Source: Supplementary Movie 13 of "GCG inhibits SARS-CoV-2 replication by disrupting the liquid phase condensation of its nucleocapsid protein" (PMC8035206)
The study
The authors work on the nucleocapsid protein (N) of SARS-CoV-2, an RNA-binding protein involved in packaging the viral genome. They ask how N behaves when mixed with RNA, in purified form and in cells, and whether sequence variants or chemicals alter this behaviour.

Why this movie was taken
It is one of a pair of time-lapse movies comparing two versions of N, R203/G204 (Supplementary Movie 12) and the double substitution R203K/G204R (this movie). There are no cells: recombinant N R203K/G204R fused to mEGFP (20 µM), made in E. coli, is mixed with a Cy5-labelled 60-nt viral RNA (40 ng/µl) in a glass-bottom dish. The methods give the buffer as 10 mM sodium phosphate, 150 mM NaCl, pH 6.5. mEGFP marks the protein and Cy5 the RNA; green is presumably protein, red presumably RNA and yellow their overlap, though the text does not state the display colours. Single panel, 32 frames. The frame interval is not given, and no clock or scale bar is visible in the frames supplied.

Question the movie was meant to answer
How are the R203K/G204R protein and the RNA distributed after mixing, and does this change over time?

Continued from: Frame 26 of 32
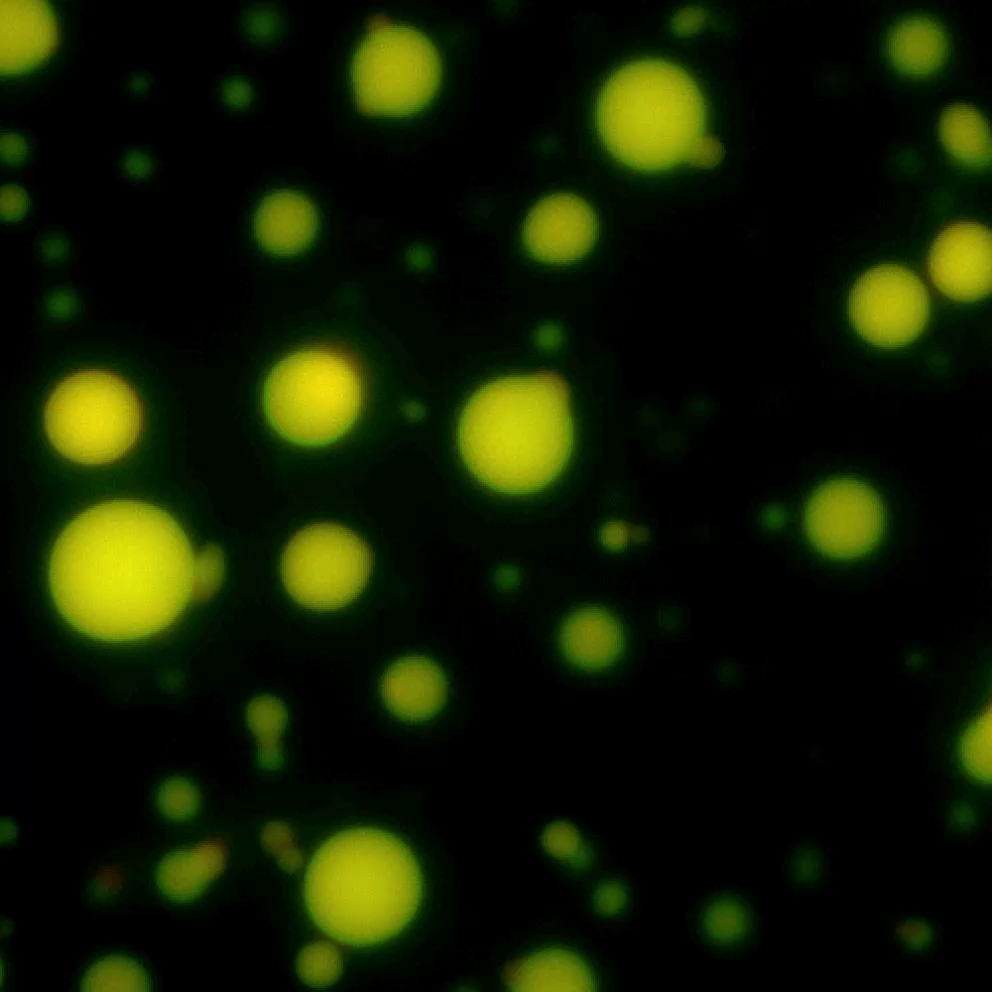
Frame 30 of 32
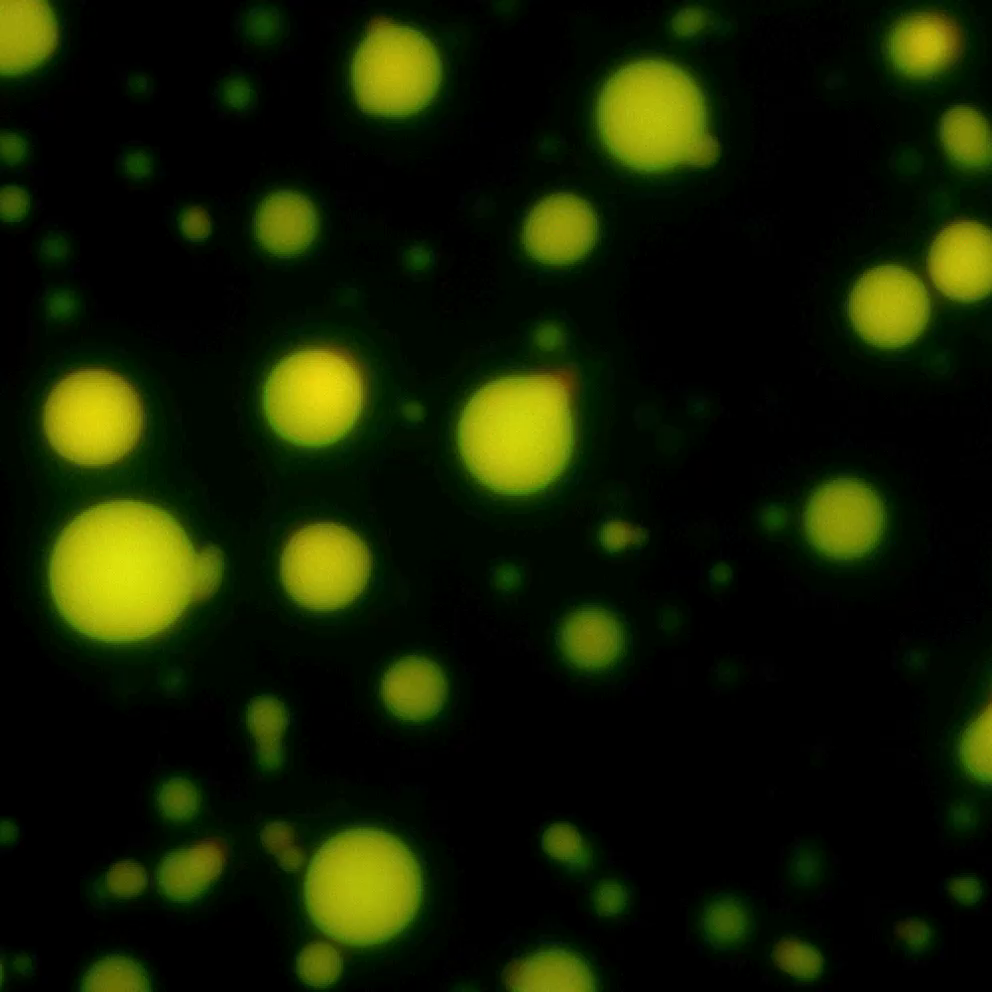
Condensed N and RNA are still raining onto the dish floor late in the movie, so the pool of droplets in solution is not yet exhausted. The faint Cy5 spot at lower left became a small droplet with both labels one frame later, again as expected of a sinking droplet. Other small ones then settled near the lower right, including a touching pair, and one beside the upper-left droplet.

Two larger droplets also received newcomers on their shoulders. The top-right one brightened off-centre with a Cy5-tinted flank, and the central one gained a pointed, Cy5-tinted bump where its earlier shoulder had been blending. Both stay distinct for three frames.

Merging is partial and slow: the small droplet on the large upper one now joins it more smoothly, and the lower-left dumbbell has almost no mEGFP dip left at its neck but still has not rounded up. The oval beside the largest makes no clear progress, and the body right of centre still carries its distinct small neighbour. Pinning, drainage and stiffening all remain possible. Settled droplets retain both labels together.

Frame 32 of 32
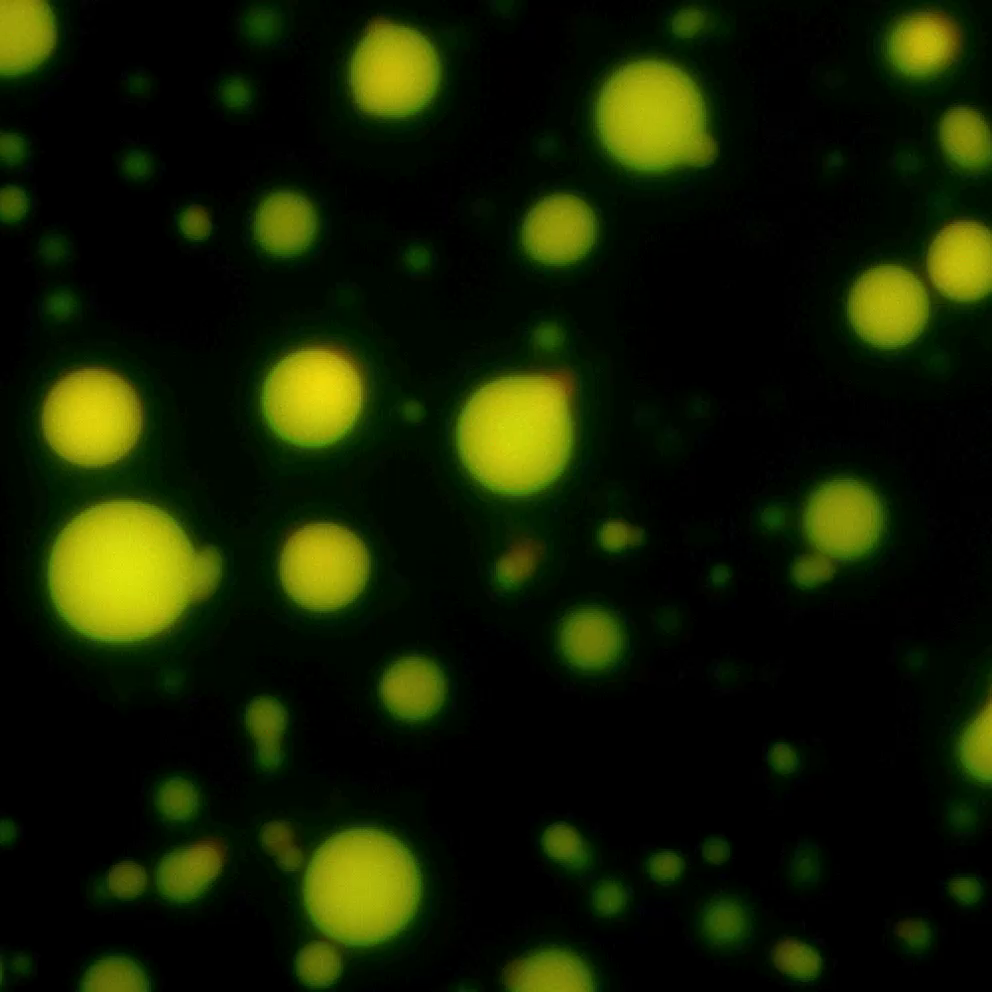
The dense N-RNA phase is still being delivered to the dish floor as the movie ends, so the sample has not reached a steady state. Three small droplets settled in the dark solution at lower right. An elongated pair landed against the mid-sized droplet farther right, and another body landed on the tiny resident below the central droplet, leaving mEGFP at the resident's position and a Cy5 tint on the newcomer. The elongated pair keeps almost all of its Cy5-to-mEGFP balance one frame after landing, so its tint does not yet separate focal height from composition.

That pair was already joined when first seen. If it formed in solution, slow merging does not require pinning to glass, leaving drainage or stiffening more likely for it.

Merging elsewhere is nearly static: the central bump and the right-edge pair persist, while the dumbbell has lost its mEGFP neck but remains an elongated taper. Throughout, R203K/G204R N and RNA stayed mixed in droplets that grew by landing and uneven fusion. This movie alone cannot show whether the substitutions cause that slowness.

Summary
SARS-CoV-2 N dimers carry disordered segments that, from other work, help make many weak contacts with RNA and condense with it into a dense phase (PMC7737613). Here R203K/G204R N and the 60-nt RNA were already together in round droplets at frame 1; no frame interval is given, so times are frame numbers. Between frames 1 and 13, mid-sized droplets sank onto the dish floor. From about frame 15 newcomers were mostly small, some perched on residents, and arrival continued to frame 32. The largest droplet met a neighbour at about frame 3; its outline was 10% longer than wide at frame 6 and 5% by frame 14, so the dense phase flowed and had surface tension. Other mergers were uneven: some bumps smoothed, and the lower-left dumbbell filled its neck without rounding up, while the oval beside the largest droplet and the central bump remained at 32. Total condensate in view rose through landing and fusion. Slow fusion might reflect stiffening, pinning to glass or, where no true neck exists, undrained solution.

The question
The movie partly answers it. Distribution is clear: in every frame, mEGFP-N and Cy5-RNA overlap through the settled droplets, and no stable protein-only or RNA-only core appears. The solution looks dark, but faint signal is cut off, so dissolved N is not measured. Change over time is also clear in kind: resolved bodies rise from 15 to about 50 and their coverage from about 8% to 18% of the field, and some fuse. Cy5-tinted edges and mostly mEGFP small bodies probably reflect focal height, but unequal composition is not excluded. In Supplementary Movie 12, R203/G204 N also overlaps with RNA and keeps landing, but its condensates cover about 1% of the field at frame 1 and 9% at 32, and about two thirds of the larger ones are over 20% longer than wide at the end, against a quarter here. Slow, incomplete fusion is therefore not special to the variant. With one movie each, and unknown scale and delay after mixing, the difference cannot be pinned on the substitutions.

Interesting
First, rounding does not follow size as in a simple liquid. The largest droplet halved its elongation in about eight frames, yet a droplet half as wide, formed by a merger at frame 12, stayed about 11% longer than wide to frame 32, while a similar-sized one above the largest became round. Pinning to the glass fits such unevenness; stiffening is possible, and wild-type N condensates are known to fuse slowly and exchange N slowly (PMC7820290). Confidence is moderate to low. FRAP and optical-tweezer fusion at set ages, on passivated glass, would test this.

Second, the droplet above the largest widened by about a quarter between frames 7 and 32 and brightened in both labels, beyond its one small visible merger, while isolated settled droplets widened by only about 5-10%, mostly early, and dimmed. The isolated ones probably spread on the glass or shifted in focus. Spreading alone would not be expected to brighten the first; unseen droplets landing on it are more likely, and uptake of dissolved N is known to be very slow in similar condensates (PMC7820290). I am fairly unsure; confocal z-stacks measuring volume and contact angle would separate these.

Third, droplets of similar width kept different Cy5-to-mEGFP ratios, about 0.92 for one of the right-edge pair against 0.77 for a droplet present from the start, for over 20 frames, and a Cy5-rich flank on the bottom-edge droplet persisted throughout. Motion between exposures cannot explain either. They may sit at different heights, or later arrivals may be genuinely richer in RNA. Confidence in the latter is low. Z-stacks with chromatic correction beads and swapped fluorophores would decide.

